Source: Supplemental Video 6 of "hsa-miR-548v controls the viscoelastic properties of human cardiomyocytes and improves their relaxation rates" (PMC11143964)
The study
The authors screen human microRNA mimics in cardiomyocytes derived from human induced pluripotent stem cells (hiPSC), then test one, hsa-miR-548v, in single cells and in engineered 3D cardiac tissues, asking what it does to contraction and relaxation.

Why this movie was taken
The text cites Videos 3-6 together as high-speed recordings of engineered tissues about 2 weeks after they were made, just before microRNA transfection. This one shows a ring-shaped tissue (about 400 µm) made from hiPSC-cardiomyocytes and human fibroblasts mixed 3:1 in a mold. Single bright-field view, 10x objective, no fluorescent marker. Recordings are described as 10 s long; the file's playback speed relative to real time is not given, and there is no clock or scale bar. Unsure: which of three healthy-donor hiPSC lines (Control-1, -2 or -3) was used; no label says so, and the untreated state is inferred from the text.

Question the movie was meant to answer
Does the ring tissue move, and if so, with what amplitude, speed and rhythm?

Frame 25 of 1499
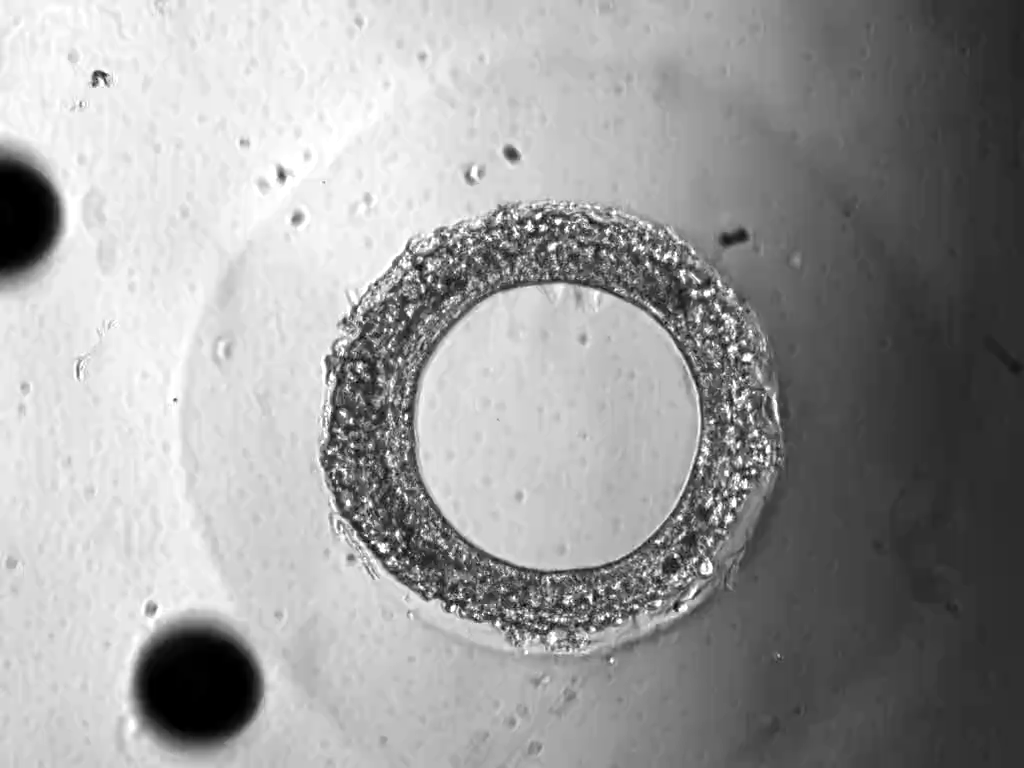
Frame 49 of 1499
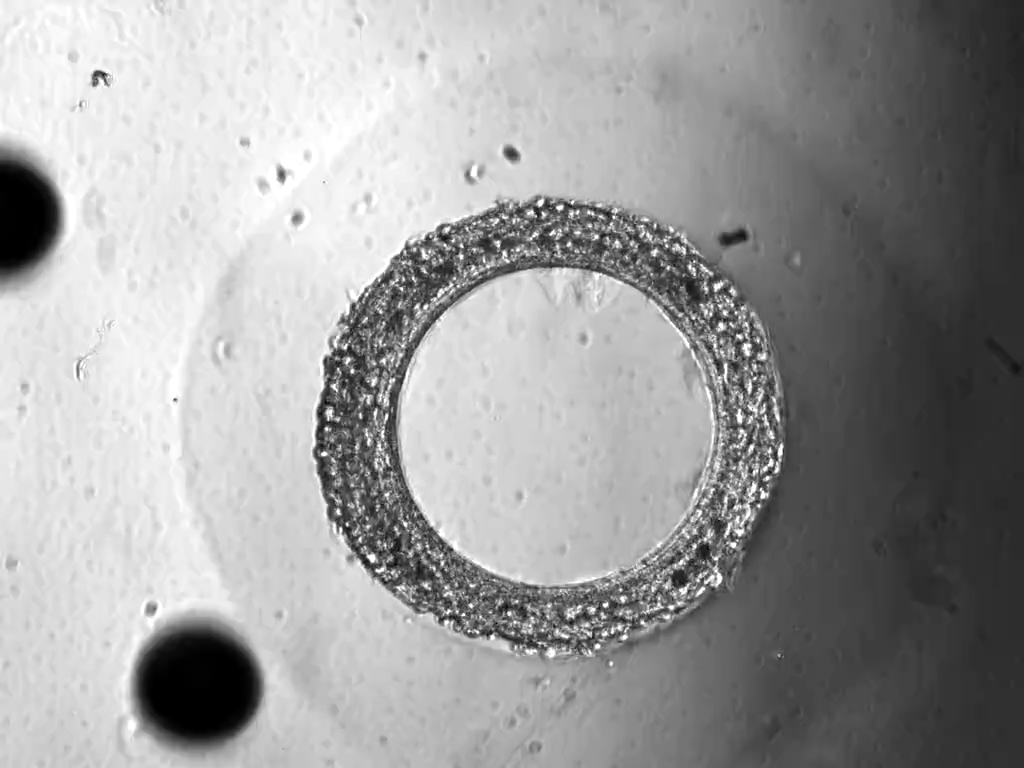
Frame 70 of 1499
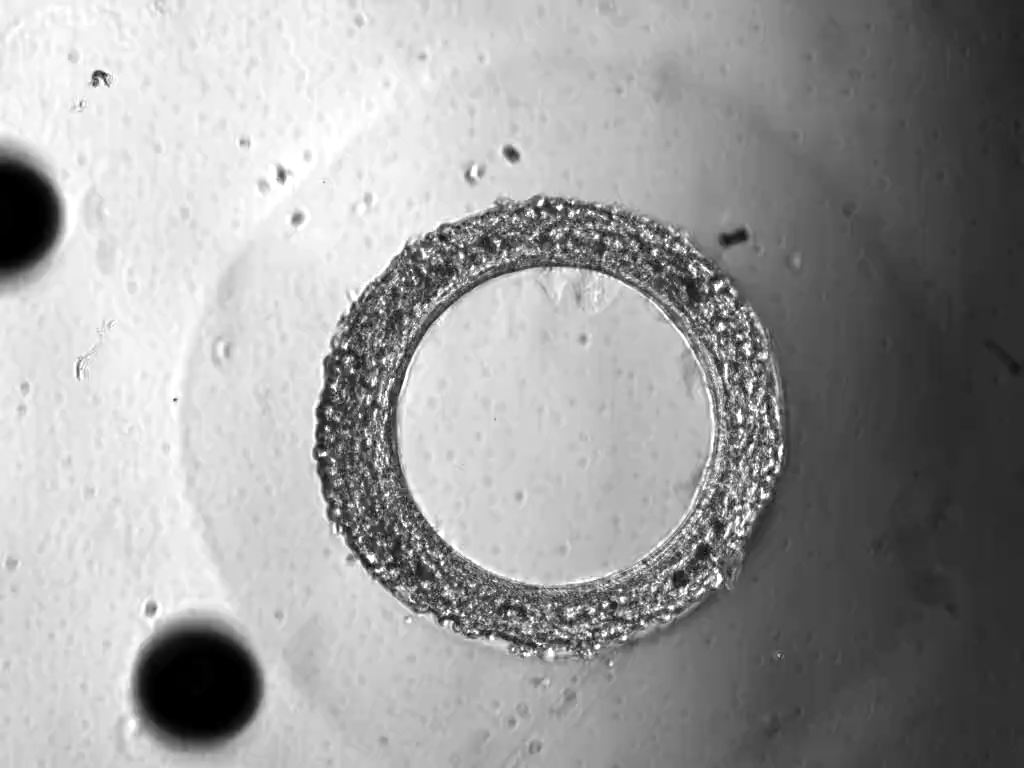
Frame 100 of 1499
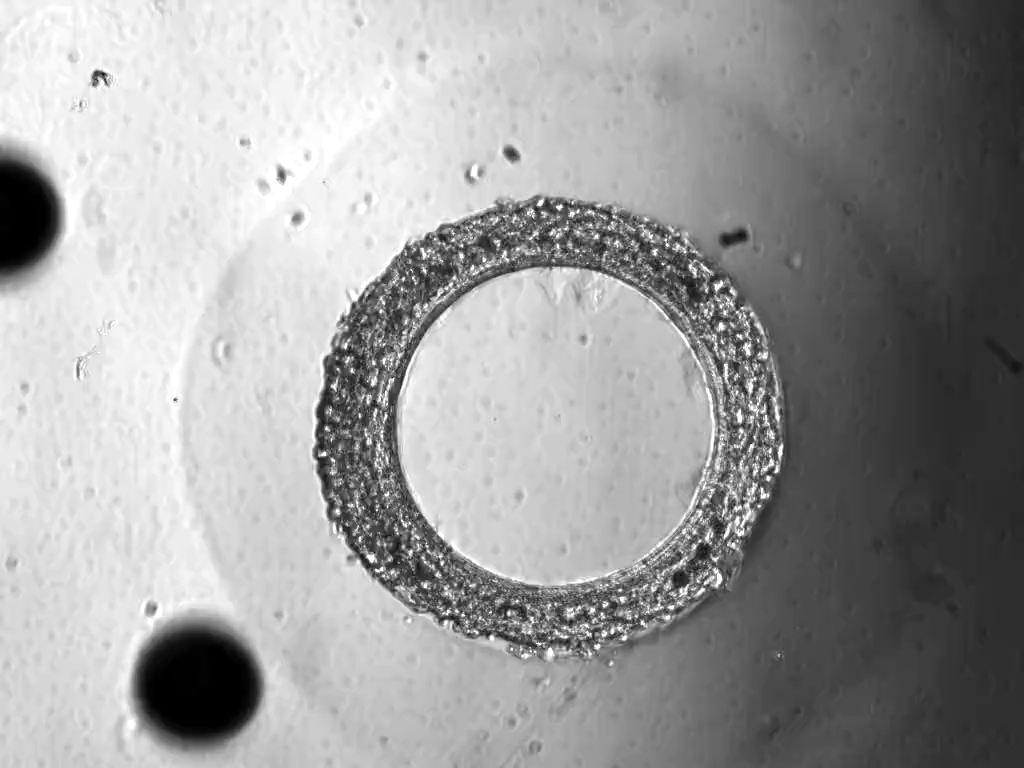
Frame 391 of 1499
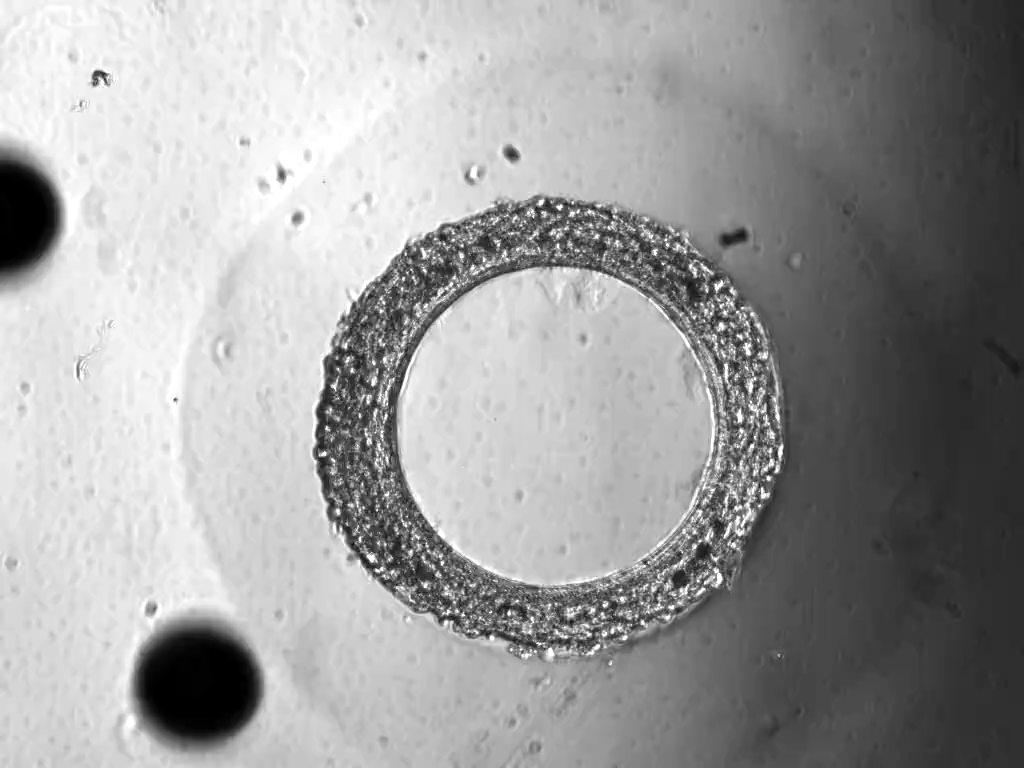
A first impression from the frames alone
The outer wall creeps back through diastole while the lumen margin has almost stopped. Seen: in the kymograph the lumen margin returns after each beat and then runs nearly flat. The outermost wall layer and the pale line beside it keep drifting outward along a decaying curve until about the next upstroke. This repeats after every beat. Established: crossbridge detachment, matrix and adhesions can all give slow relaxation tails. Inference: a common active tail should appear at both margins, so a viscous component confined to the outer layer is more likely. Candidates are a fibroblast or matrix skirt, fluid refilling a gap, or adhesion to the mold floor. If the creep is unfinished when the next beat starts, outer-edge position would depend on beat rate, and outer-edge tracking would give a slower relaxation than lumen tracking. That would matter for a study of relaxation.

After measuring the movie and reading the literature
One loose clump lags behind a beating ring
The slow creep seen after each heartbeat belongs mostly to one small clump on the outside of the heart-tissue ring that the sampled line happened to cross; the wall itself, inside and out, has only a tail of well under one pixel.

What cannot be settled comes first. The movie has one spontaneous rate, no drugs and no stain, so the cause of any lag is untested. A strict test that inner and outer wall relax with equal time constants in every sector was not clean: the outer fit was more than 1.5 times slower in 6 of 12 sectors of this ring, though two are failed fits and the other four have outer amplitudes of 0.07-0.22 pixel. Video 5 has a larger outer tail in 11 of 12 sectors, with the same time constant.

The ring beats 15 times; its lumen radius falls from 159 to 142 pixels. The first reader saw, on one vertical line, the lumen margin stop while the outer edge kept creeping, and suggested a viscous outer layer.

The creep on that line is real but belongs mainly to one clump. Beat-averaged columns show it near x = 520-535, while at 500, 550, 570 and 590 the edge and pale rim settle by about 45 frames after onset. Subtracting late diastole from a frame 60 frames after onset leaves one hot spot: residual 18.5 in that sector, 3.5-10.1 in the other 23. The object is granular and about 30 pixels across. Its outer part is still nearly 4 pixels short at 45 frames, when the wall above, the edge on either side and the lumen margin are within 0.3 pixel. It lags in 15 of 15 beats. Patch matching on it is only moderate (about 0.65), so the numbers are approximate. Two weaker laggards sit elsewhere on the outer surface.

The wall has a small tail of 0.3-0.5 pixel at all depths, shared with the lumen margin; pooled time constants are 4.7-6.8 kept frames in the wall and 7.6 at the lumen, against 13.9 for the clump. All three other ring movies show a tail through the wall. None shows a clump creeping outward by several pixels; my earlier statement that Video 4 does was not upheld by tracking.

The simplest account, inferred, is a loosely attached clump recoiling passively, plus ring and soft pillar settling together; the nearest opened paper, PMC11001295, describes that pillar. The source paper measures inner area (Figure 2B), so the clump does not enter its readout, and nothing I read there describes it. A single-line kymograph took a local attachment for a layer. Low interest.

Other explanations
Viscous outer layer (fibroblast or matrix skirt round the whole ring): about 7%. For: Video 5 outer amplitude larger in 11/12 sectors; main-movie outer tau longer in 6/12; Video 7 outer layers 0.38 against about 0.26 px. Against: outer amplitude larger in only 4/12 main sectors; Video 5 time constants equal; edge flat either side of the clump. Fluid refilling a gap: about 3%. For: a pale gap opens in systole. Against: its outer border is nearly stationary and it settles early at x=550-590. Adhesion to mold floor or gel: about 3% for the whole wall; for the clump itself it cannot be separated from loose tethering. Compression artefact: about 2% as source of the clump creep; it can flatten single-beat tails but not easily make several pixels of drift in 15 of 15 beats. Residual crossbridge tension: possible for the small shared tail; not testable here.

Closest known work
PMC11001295 (opened by passages), nearest: same ring type, 3:1 cardiomyocytes to fibroblasts, deformable PEG pillar (11.4 kPa), readout from pillar area, fibroblasts in a basal layer on glass. A word search for viscoelastic, creep, outer edge or outer diameter found no match there. Left as new: only that one clump lags the wall in one movie, which is incidental. PMC11143964 (source, opened): lumen area only. PMC10130626 (not opened, abstract): related pillar platform. Two searches found no inner-versus-outer ring comparison.

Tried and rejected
Radial layers in twelve sectors, lumen threshold edge, 2D patches, beat-averaged columns, late residual images. Added on checking: automatic inner-against-outer fits by sector in all four rings and clump patches in Videos 4, 5, 7. The latter withdrew my claim of clear lagging clumps in Video 4: the residual image was bright there because the clumps have high contrast. Patch tracking near peak contraction gave false locks. The fit to the left half of the clump failed. A 'static debris' patch moved about 0.2 px, roughly the noise limit for small patches. Pacing and drug tests cannot be run.

